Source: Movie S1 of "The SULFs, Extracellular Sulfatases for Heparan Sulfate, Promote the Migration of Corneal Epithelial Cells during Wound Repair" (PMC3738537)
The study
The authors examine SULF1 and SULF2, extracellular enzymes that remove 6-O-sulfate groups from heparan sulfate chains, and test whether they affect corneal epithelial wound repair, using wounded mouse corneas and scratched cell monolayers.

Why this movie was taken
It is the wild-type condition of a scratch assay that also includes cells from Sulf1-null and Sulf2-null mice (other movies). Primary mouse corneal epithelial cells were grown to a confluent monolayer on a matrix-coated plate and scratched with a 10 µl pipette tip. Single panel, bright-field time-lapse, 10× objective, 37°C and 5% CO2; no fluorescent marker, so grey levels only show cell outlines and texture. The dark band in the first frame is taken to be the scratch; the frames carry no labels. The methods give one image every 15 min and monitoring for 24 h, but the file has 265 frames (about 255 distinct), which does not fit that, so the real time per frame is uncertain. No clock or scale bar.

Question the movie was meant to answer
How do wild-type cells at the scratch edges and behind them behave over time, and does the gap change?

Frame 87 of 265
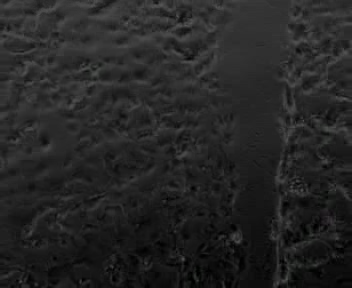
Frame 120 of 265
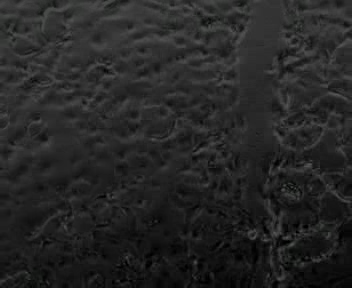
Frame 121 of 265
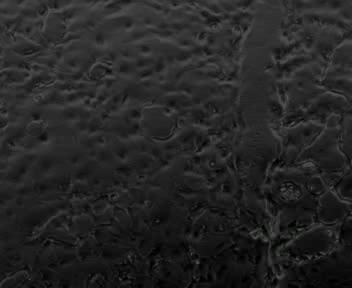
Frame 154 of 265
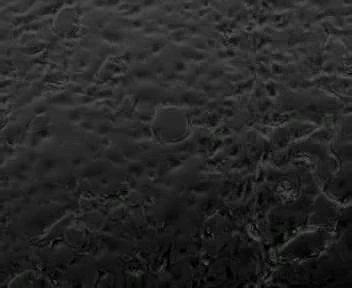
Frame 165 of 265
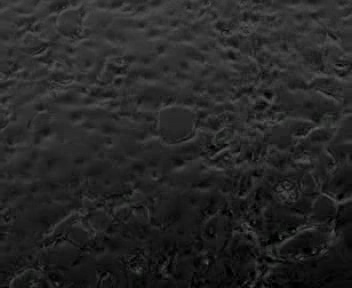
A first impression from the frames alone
The large smooth patch may be a temporary hole opened in the follower sheet, a reading the notes did not consider. Seen: a faint rounded outline at frames 87-114 becomes a sharply bordered, texture-free patch by frames 121-182. It turns polygonal, narrows as its rear border moves forward more than its front border, and is a small wedge by about frame 232. Its interior looks as featureless as the bare lane at frame 129. It becomes conspicuous while the left front is advancing and shrinks after the gap closes. Inference: besides a very spread cell or a fluid dome, it could be exposed matrix where the follower sheet thinned or tore under tension and was later resealed. If so, wild-type closure would include internal opening and repair, and counting only the main lane would miss bare area. A smooth interior alone does not prove a hole.

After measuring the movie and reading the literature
Smooth patch opens, then shrinks behind wound edge
In one movie of a healing sheet of mouse corneal cells, a smooth patch about two to three cells in area appears behind the advancing edge, is largest shortly after the scratch shuts, and then shrinks away; whether it is a hole, a fluid blister, a vacuole or a thin cell cannot be told from the movie.

What would decide between a hole and a covered patch, a membrane label or optical section, cannot be run on this file, and the one substitute test did not support a hole. What is established is the behaviour of one patch in one wild-type movie.

The patch is real. In refreshed frames its interior is as smooth as the bare lane (0.031 against 0.023-0.031 at frame 121), and in 6 of 7 frames tested between 121 and 182 none of 300 sampled sheet discs was as smooth. Before 121 and from 197 on it was not exceptional. The codec exaggerates how abruptly it sharpens. Each source image is held about five frames, so the film has about 53 images; the shRNA movies, counted the same way, come to 15.75 h and agree with the 16 h figure panels. This movie would then last near 13 h and the sharp phase near 5.5 h (inference).

Two corrections to the first reader. The patch does not shrink as the lane closes: the lane is shut by frames 135-145, while the patch peaks near 165 at about 710 pixels, some 2.5 cell territories. And the outlined area was not empty earlier. From about frame 73 it held a nucleus-like spot that came to lie at the upper-right rim and was gone from the interior by 134.

Tissue motion explains the patch only partly. Cells ahead outran cells behind as it first widened, and the two sides converged as it shrank, but in the two middle time bins the patch kept growing while its flanks did not separate: 3 of 5 bins agree. Tension as the cause is therefore untested.

A through-hole is the best single reading (about 40%): lane-like smoothness, no nuclei inside, later filling by textured cells. A blister or vacuole that pushed a nucleus aside is close behind (about 35%), helped by the spot's path, the double rim and interior shading that seemed to move with the patch rather than stay fixed. A thin spread cell is about 20%.

Similar outlined patches were seen in 2 of 4 other movies, one in Sulf1-null and two in Sulf2-null cells, none shown to match bare lane. So there is no evidence that this is specific to wild type. The paper reports only lane closure and edge speed; Fig 3 is its only figure of this experiment. The nearest paper I opened describes holes that form and heal in epithelial monolayers by simulation, citing MDCK experiments. Only the setting would be new, and only if this is a hole.

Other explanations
1. Fluid blister, dome or large vacuole pushing a nucleus to the rim (about 35%). For: spot moving to the rim, round outline, double bright crescent rim, co-moving interior shading. Against: no roof nuclei seen over about 2.5 cell territories, no bright lens-like interior. Undecidable without optical sections.
2. One very spread thin cell or a superficial squame (about 20%). For: began as an outlined area with one nucleus-like spot. Against: no spot inside from 134 to about 205; smooth nucleated cells in S2 show obvious nuclei.
3. Codec smoothing or display artefact (under 5%). Against: lane-like smoothness at 4 independent refresh frames with moving borders. Codec timing does exaggerate the abruptness at 121.
4. Remnant of the second bare stripe of frame 1: unlikely; that stripe filled by about frames 45-55 and the outline lay to its left with interior structure.

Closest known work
PMC13469578 (passages opened), the nearest: simulated spontaneous holes in epithelial monolayers; cites MDCK holes on soft substrates, says local strain nucleates holes and that holes can heal. Same: a finite-lifetime opening in a moving sheet. Differs: model, no scratch, no corneal cells. Left as new: only the setting (primary corneal sheet behind a scratch), and only if the patch is a hole.
PMC12527913 (passages opened): curvature-dependent closure of patterned gaps; not spontaneous internal holes.
PMC11525174 (abstract opening only): rupture of stretched monolayers.
PMC4309897 (abstract opening only): closure of imposed gaps over non-adherent areas.
PMC10690596 (abstract opening only): fluid-filled epithelial domes, the main rival.
Ten searches found no paper on a smooth patch opening and closing in the follower sheet of a corneal scratch assay; the search covers titles and abstracts only.

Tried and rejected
Grey level against lane: no discrimination. Fixed substrate marks: lane zero-lag correlation 0.19-0.62 as control, patch inconsistent, sheet controls overlapping, no support for a hole. Stretch-driven opening throughout: fails in 2 of 5 time bins. Automatic smooth-region detector found the WT patch but also many irregular sheet areas, so no count per genotype is given. S2/S3 patch texture 0.045-0.113 against lane 0.015-0.23 depending on row: too variable to match. A second, smaller outlined area in the WT movie (near 62,22) was nearly as smooth (0.029-0.034) but was not followed. That the patch shrinks as soon as the lane closes was rejected: it peaks later.

